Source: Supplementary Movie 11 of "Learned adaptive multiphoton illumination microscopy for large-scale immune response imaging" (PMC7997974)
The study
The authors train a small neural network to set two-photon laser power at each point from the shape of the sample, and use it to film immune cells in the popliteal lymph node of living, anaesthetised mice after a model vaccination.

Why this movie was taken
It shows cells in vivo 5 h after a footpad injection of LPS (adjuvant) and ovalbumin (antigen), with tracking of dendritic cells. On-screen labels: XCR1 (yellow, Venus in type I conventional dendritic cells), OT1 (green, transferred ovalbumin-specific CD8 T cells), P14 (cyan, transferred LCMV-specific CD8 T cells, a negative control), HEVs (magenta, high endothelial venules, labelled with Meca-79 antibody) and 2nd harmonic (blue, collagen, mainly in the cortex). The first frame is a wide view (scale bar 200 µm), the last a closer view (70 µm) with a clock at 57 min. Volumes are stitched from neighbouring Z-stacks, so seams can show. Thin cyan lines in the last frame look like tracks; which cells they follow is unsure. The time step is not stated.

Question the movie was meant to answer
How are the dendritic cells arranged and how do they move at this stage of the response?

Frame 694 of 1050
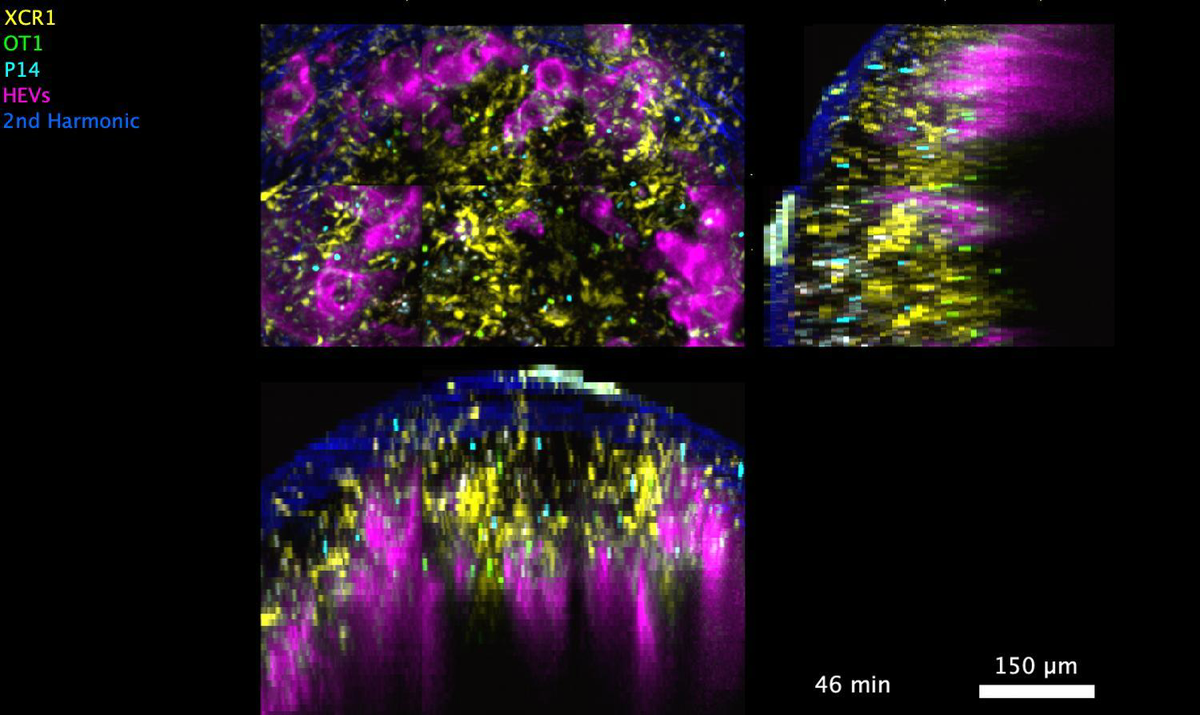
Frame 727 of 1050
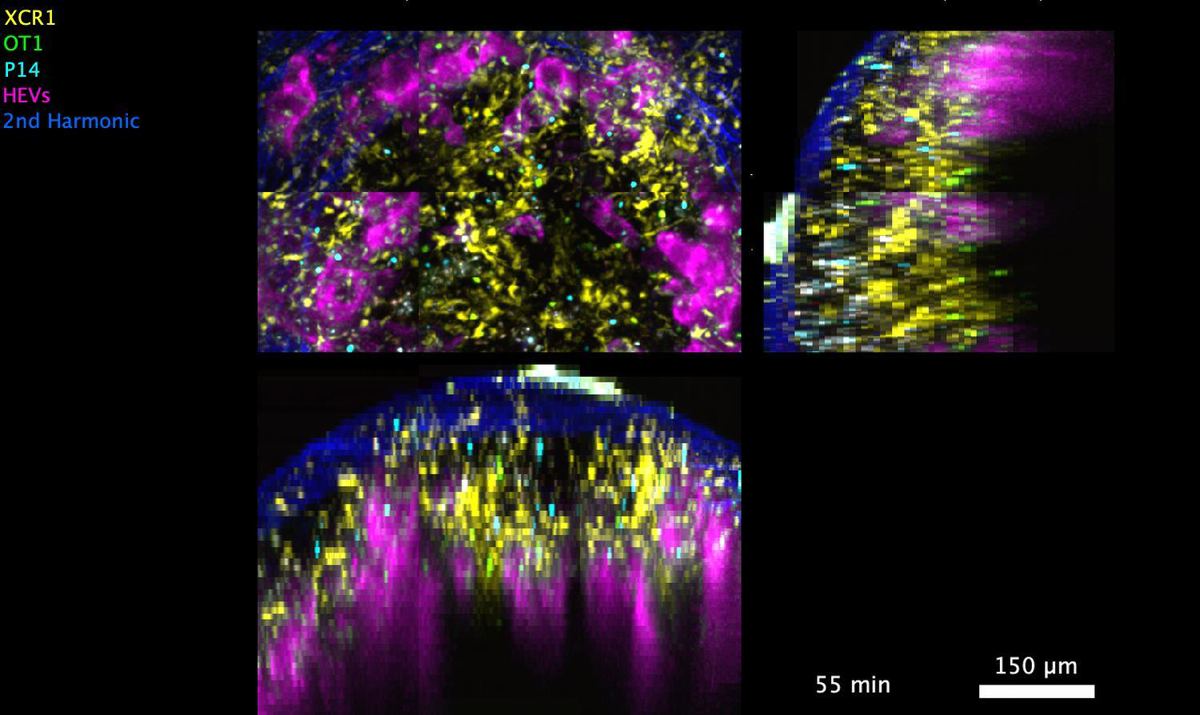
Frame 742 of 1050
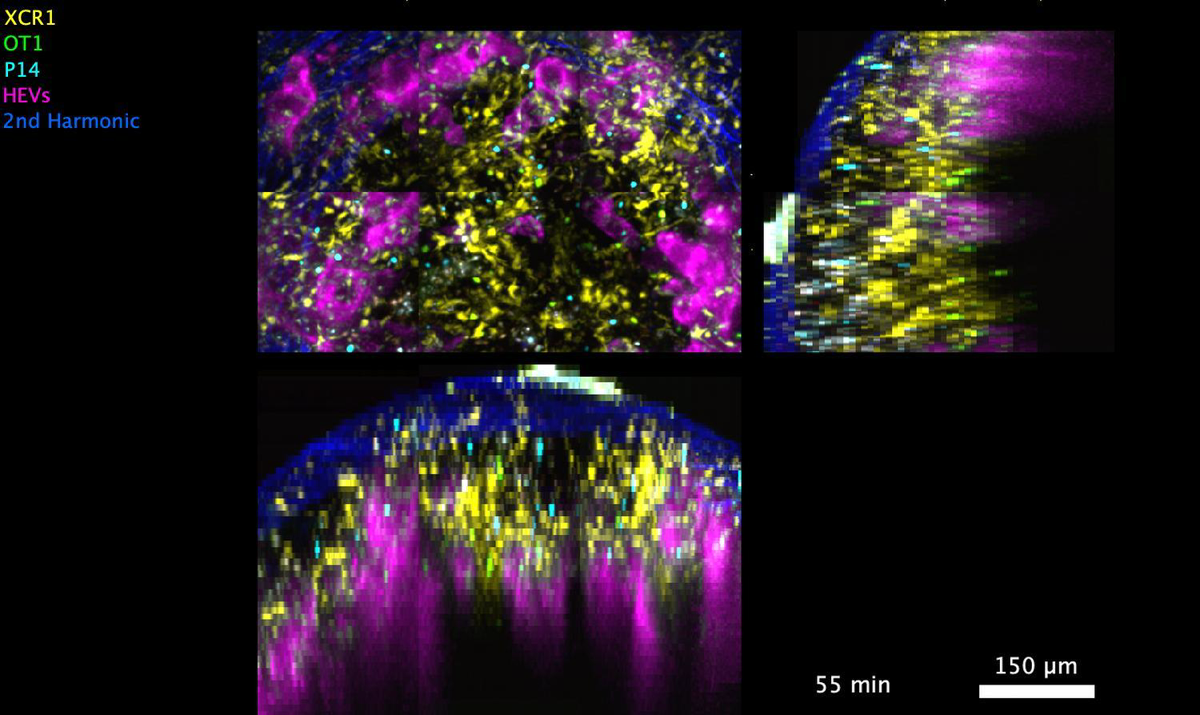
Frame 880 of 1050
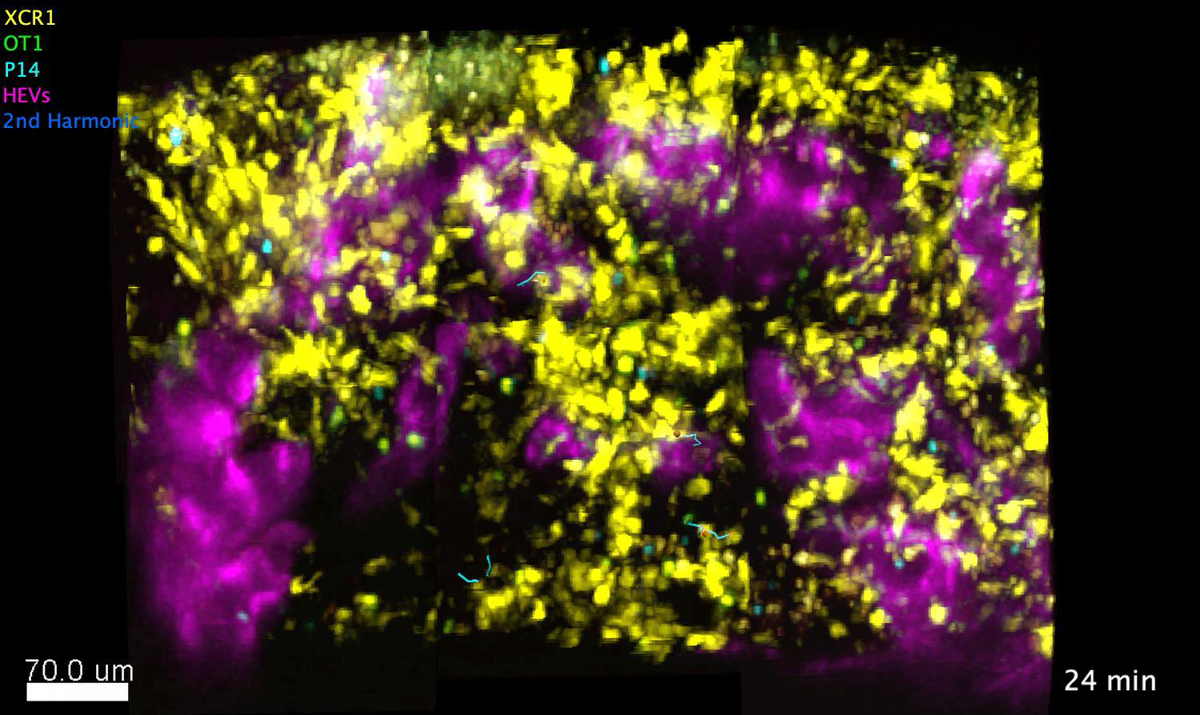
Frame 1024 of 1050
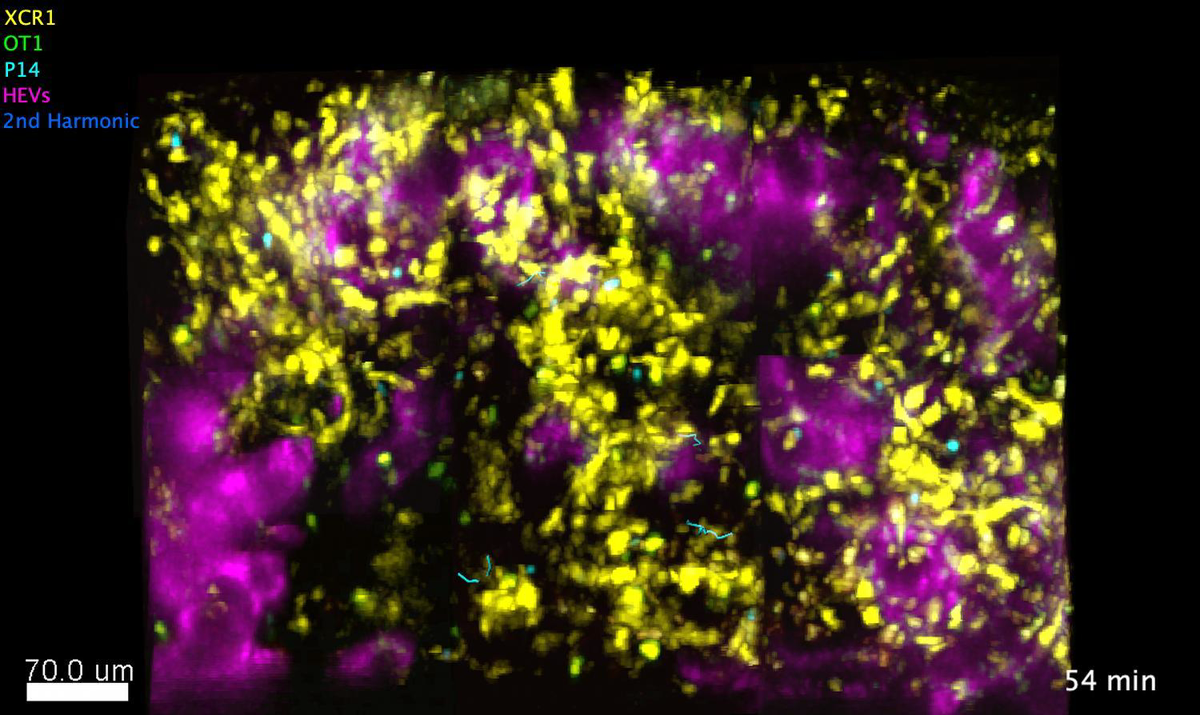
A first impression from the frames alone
Two XCR1+ dendritic cells converge and slow as they near each other. Frames: the notes measure a tracked pair closing from about 24 to 8 µm in 9 min, starting near 3 µm/min and slowing, after which the markers are gone. Established: conventional dendritic cells resident in T zones are usually described as slow and probing in place. Inference: approach plus slowing suggests attraction, a shared chemotactic cue or a common fibre track, so local clustering could be an early step after adjuvant. It is one chosen pair in projection, with no unvaccinated live control.

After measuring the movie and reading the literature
Two lymph-node dendritic cells drift together after vaccination
One of two hand-marked pairs of dendritic cells closes in over nine minutes and illustrates the clustering the authors already report, but it is not shown that the cells attract each other or brake on approach.

What would decide this, depth-resolved tracks of all cells in vaccinated and control nodes, cannot be had from the movie. What can be checked is one approach by one pair, out of two pairs the authors marked in the closing segment of Movie 11, five hours after LPS and ovalbumin.

The approach is there. The segment is a set of stills 3 min apart. The two markers go from 23 to 18, 10 and 7-8 µm apart in projection over 9 min, then both vanish. Whole-field drift is about one pixel and cannot cause this. The slowing is weaker than stated: the deep region jumped about 3 µm between the first two time points, inflating the starting speed, and the gap closed fastest in the middle step. The left cell is dimmer than its surroundings at three of four time points, so its identity rests on the authors' marker. Contact or stable pairing is never seen. The second marked pair comes to 7 µm and then separates to about 19 µm.

Does it show attraction? One chosen pair cannot. Wanderers with the paper's own motility make an approach this large in about 1% of pairs starting this far apart, and half of the steadily closing ones also end slower than they began. The authors had 5332 tracked cells at 5 h. My population test in projection is mixed. Pairs starting 19.5-27 µm apart, like this one, closed by 8 µm or more less often than with shuffled steps (5.3% against 6.5%), where injected attraction gives an excess. Pairs starting 27-35 µm apart closed slightly more often (8.0% against 7.3%), outside the range of no-attraction simulations. Together they match neither model, and the detector missed the dim marked cell. The test therefore neither supports attraction nor excludes it.

The paper already covers the behaviour. It says new clusters form from separated dendritic cells moving toward one another and from single cells joining larger groups, citing this movie. Fig. 3c plots local density rising about 10% in 80 min at 5 h but not in a live control, with motility the same in both. A general slowing at this stage goes against that measurement; slowing only on contact is untested. The other time-lapses opened cannot test it.

Verdict: a real, hand-picked approach illustrating a published result. Attraction and braking remain unproven.

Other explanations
1. Attraction or a shared cue (about 0.2). For: the paper's 3D density rises at 5 h with unchanged motility; excess closure at 27-35 µm in the 2D test. Against: deficit at 19.5-27 µm, where this pair starts; the other marked pair separates; no depth, no perturbation.
2. Drift or a tile shift making the closure (about 0.05). A 3 µm shared shift inflates first-step speed but not the gap.
Two further possibilities overlap with the readings above and are not added to the total:
3. The cells are moving toward the larger XCR1 group below and right of them rather than to each other (about 0.3). For: local yellow rises from 28 to 45 units in 0-30 min; the paper describes cells joining existing clusters. Against: markers stop at 9 min; brightening may be signal or depth.
4. The cells pass at different depths (about 0.3). For: projection only. Against: the authors' detection was 3D and they chose the pair to show clustering.
5. A common fibre track: no stromal label, untestable.

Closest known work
PMC7997974 (source; opened). Same: separated XCR1+ DCs moving toward one another at 5 h, in this very movie. Left over: only the per-pair distances and the claimed slowing, which is weak here and not reported there. Seven searches gave no closer paper by title or abstract; none of those hits was opened. PMC5362251, tried from memory as work on T-cell-driven XCR1+ DC gathering, is not in the open collection, so that lead is untested.

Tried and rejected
Whole-field drift as the cause of closure: rejected, about 1 px and shared.
Phase correlation failed on a library argument and was replaced by direct correlation.
Pairwise test, recalibrated with six simulations per attraction level. It detects 10-20% biased cells at 19.5-27 µm but not reliably 5%. Its strong deficit at 12-19.5 µm (1.6% vs 4.9%) is probably blobs unable to overlap, and is not read as repulsion.
2D neighbour density (35 µm) over 57 min: flat, 14.7-15.9 per thousand. Smaller radius and projected, so it neither reproduces nor contradicts the paper's 3D rise.
Pair tracking in Movies 9 and 10: not possible.

